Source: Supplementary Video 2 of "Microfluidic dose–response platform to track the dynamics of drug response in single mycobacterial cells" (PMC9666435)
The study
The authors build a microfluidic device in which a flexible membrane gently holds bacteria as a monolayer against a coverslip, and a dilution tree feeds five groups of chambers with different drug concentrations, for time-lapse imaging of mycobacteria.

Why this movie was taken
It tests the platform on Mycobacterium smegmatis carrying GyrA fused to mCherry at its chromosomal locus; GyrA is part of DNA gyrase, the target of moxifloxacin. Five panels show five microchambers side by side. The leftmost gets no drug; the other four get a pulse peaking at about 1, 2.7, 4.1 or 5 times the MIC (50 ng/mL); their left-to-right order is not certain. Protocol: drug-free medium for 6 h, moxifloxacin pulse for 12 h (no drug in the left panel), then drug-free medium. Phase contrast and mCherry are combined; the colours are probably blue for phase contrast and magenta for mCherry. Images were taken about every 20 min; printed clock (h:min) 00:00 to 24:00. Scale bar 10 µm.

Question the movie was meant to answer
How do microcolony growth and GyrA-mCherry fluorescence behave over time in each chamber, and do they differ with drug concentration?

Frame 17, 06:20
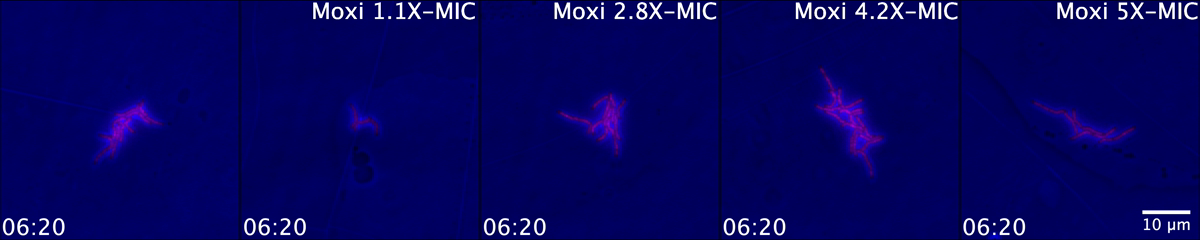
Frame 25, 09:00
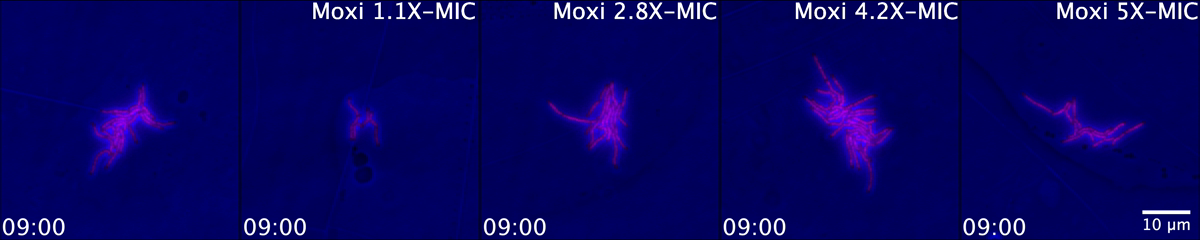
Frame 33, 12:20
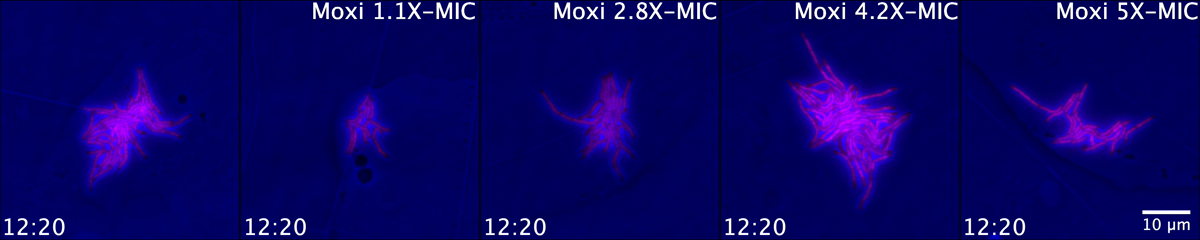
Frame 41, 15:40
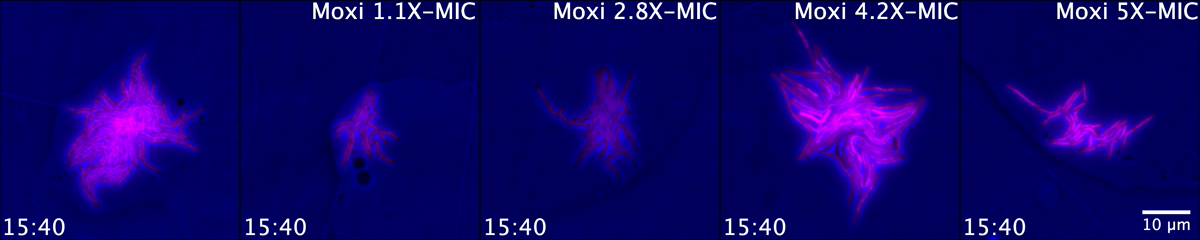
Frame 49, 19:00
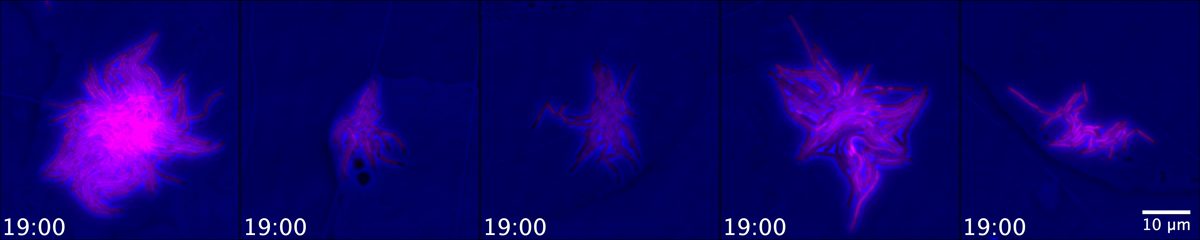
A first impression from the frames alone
GyrA-mCherry rises in single-file drugged cells hours before their growth stops, then falls after arrest. Seen: rods in the thin 5x colony brighten from about 09:00 to 13:20 while still enlarging, level off as growth fails, and are clearly dimmer by 18:20. Crowding cannot easily explain the rise in single-file arms, while exposed undrugged edge rods stay dim. Known: DNA relaxation raises gyrase expression in mycobacteria. Inference: target induction, or protein accumulating while division lags, could make this signal an early sign of stress that precedes arrest. A shared optical change around 10:20-12:00 may contribute.

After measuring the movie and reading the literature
Drug-target protein rises before one colony stops growing
In the single bacterial colony shown at the highest moxifloxacin pulse, the fluorescent drug target became about 70% brighter in isolated cells over about five hours before growth stopped and then faded, but one of the other three drugged colonies did the opposite and the authors' average at that dose shows no such rise.

Gyrase is moxifloxacin's target, and relaxed DNA is known to raise gyrase in M. smegmatis (PMC4770202). The first reader proposed that this appears in the 5x MIC colony as a brightening that precedes growth arrest. The tests that would show a cause (unrelated fusion, mRNA, beads, replicate 5x colonies) cannot be run on these files, so only the pattern is judged.

The pattern is real in 1 of 1 5x colony. On isolated single-file rods, background-subtracted signal per length rose from 270 at 5-8.3 h to 457 at 13-15 h (x1.70) and returned to 269 by 24 h; both arms agree. Undrugged rods stayed flat over the pulse. Signals were drifting down before the pulse in most panels, and against 2-4 h the 5x rise is only x1.38. The suspected optical jump is uneven frame spacing.

The rise starts near 8.3-9 h; growth stops near 14.2 h. But growth slows from 0.23 to 0.10 per hour meanwhile, which by itself concentrates a protein. A constant-production model tests this. At 13.2 h the 5x colony holds 1.10-1.80 times the prediction, depending on how biomass and baseline are chosen; the undrugged colony gives 0.98-1.21. The 5x excess is larger in 14 of 15 matched settings and absent in one. Extra production is therefore slightly more likely than not, and clearest at 8-10 h. Gyrase-specific regulation, general protein accumulation and extra copies of the oriC-proximal gene (suggested in PMC6761567) remain untested.

It does not generalise. At 2.8x, rods lost half their signal while the colony still lengthened. The 1.1x and 4.2x rods rose by about 30%. In the M. tuberculosis movie, 5x shows no rise.

The paper reports induction at lower doses and inhibition at 5x. Its 5x mean is flat to slightly low until about 15 h and its 2.8x mean climbs most, so both example colonies, also shown in Fig. 4a, oppose their own dose means. Selection of atypical colonies or a label swap cannot be told apart.

Verdict: a sound observation in one colony, of a known kind. "Target induction" is plausible but unproven; "early sign that precedes arrest" is not supported as a rule. What remains is a caution that the showcased colonies do not represent the averages, and a question, whether gyrase output or growth fails first in different colonies, that the authors' 10-42 microcolonies per dose could answer.

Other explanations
1. Dilution failure only. For: growth falls 0.23 to 0.10/h during the rise; one of 15 model settings leaves no excess over undrugged, and late calibration shrinks the excess. Against: 14 of 15 settings leave an excess. 40%.
2. General protein accumulation, not GyrA-specific. Untested; no second fluor in this movie. In Supp. Fig. 6c GFP and GyrA diverge, but in M. tuberculosis. 35%; overlaps with rival 1.
3. Gene dosage: gyrA lies about 5 kb from oriC in M. smegmatis, and extra oriC-proximal copies were suggested for another drug in PMC6761567. Untested. 20%.
4. Optical or display cause. Against: isolated rods, flat undrugged rods, steady width, no shared step, 2.8x moving the other way in the same frames. A chamber-specific lamp or focus drift has no bead control. 7%.
5. Late fall is photobleaching. Total red falls about 0.07/h at 5x, 0.11-0.13/h at 4.2x, 0.02-0.04/h at 2.8x, so equal bleaching alone does not fit, but bleaching, degradation and leakage are not separable.
6. Atypical choice or swapped labels: 5x and 2.8x examples each move opposite to their dose mean. Fig. 4a colours match the movie labels. Cannot tell.
(Overlapping, so these do not sum to 100%.)

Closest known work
Nearest: PMC9666435 (source, opened): same colony, strain and drug; reports GyrA-mCherry induction at lower doses and inhibition at 5x. Left over: an opposite, transient rise on isolated rods of one 5x colony and its order relative to arrest.
PMC4770202 (opened): M. smegmatis GyrA protein rises on novobiocin and on TopoI overexpression. Same protein and species; bulk immunoblot, other inhibitor, no timing against arrest.
PMC6761567 (opened): microfluidic M. smegmatis with gyrase inhibitors; replisome and nucleoid reporters; suggests oriC-proximal gyrase gene dosage.
PMC7911356 (opened): moxifloxacin SOS induction in M. tuberculosis; no GyrA rise in the passages read.
PMC11099131 (opened): same group; RecA-GFP rises with moxifloxacin; not GyrA in the passages read.
PMC6170449 (abstract only): E. coli gyrA promoter stimulated by DNA relaxation.

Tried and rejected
- Whole-colony mean red as main evidence: undrugged rises by crowding and saturates after about 16 h.
- Shared optical step at 10:20-12:00: uneven frame gaps.
- My first version said production rises 1.3-1.5 fold at 5x and that the model fits undrugged within 6%. Both depended on one threshold and window; across settings the ranges are 1.10-1.80 and 0.98-1.21 at 13.2 h, so the claim was narrowed.
- Rise as a general precursor of arrest: contradicted by the 2.8x colony, the 5x mean in Fig. 4d and Video 3.
- A check failed on an import and gave nothing.

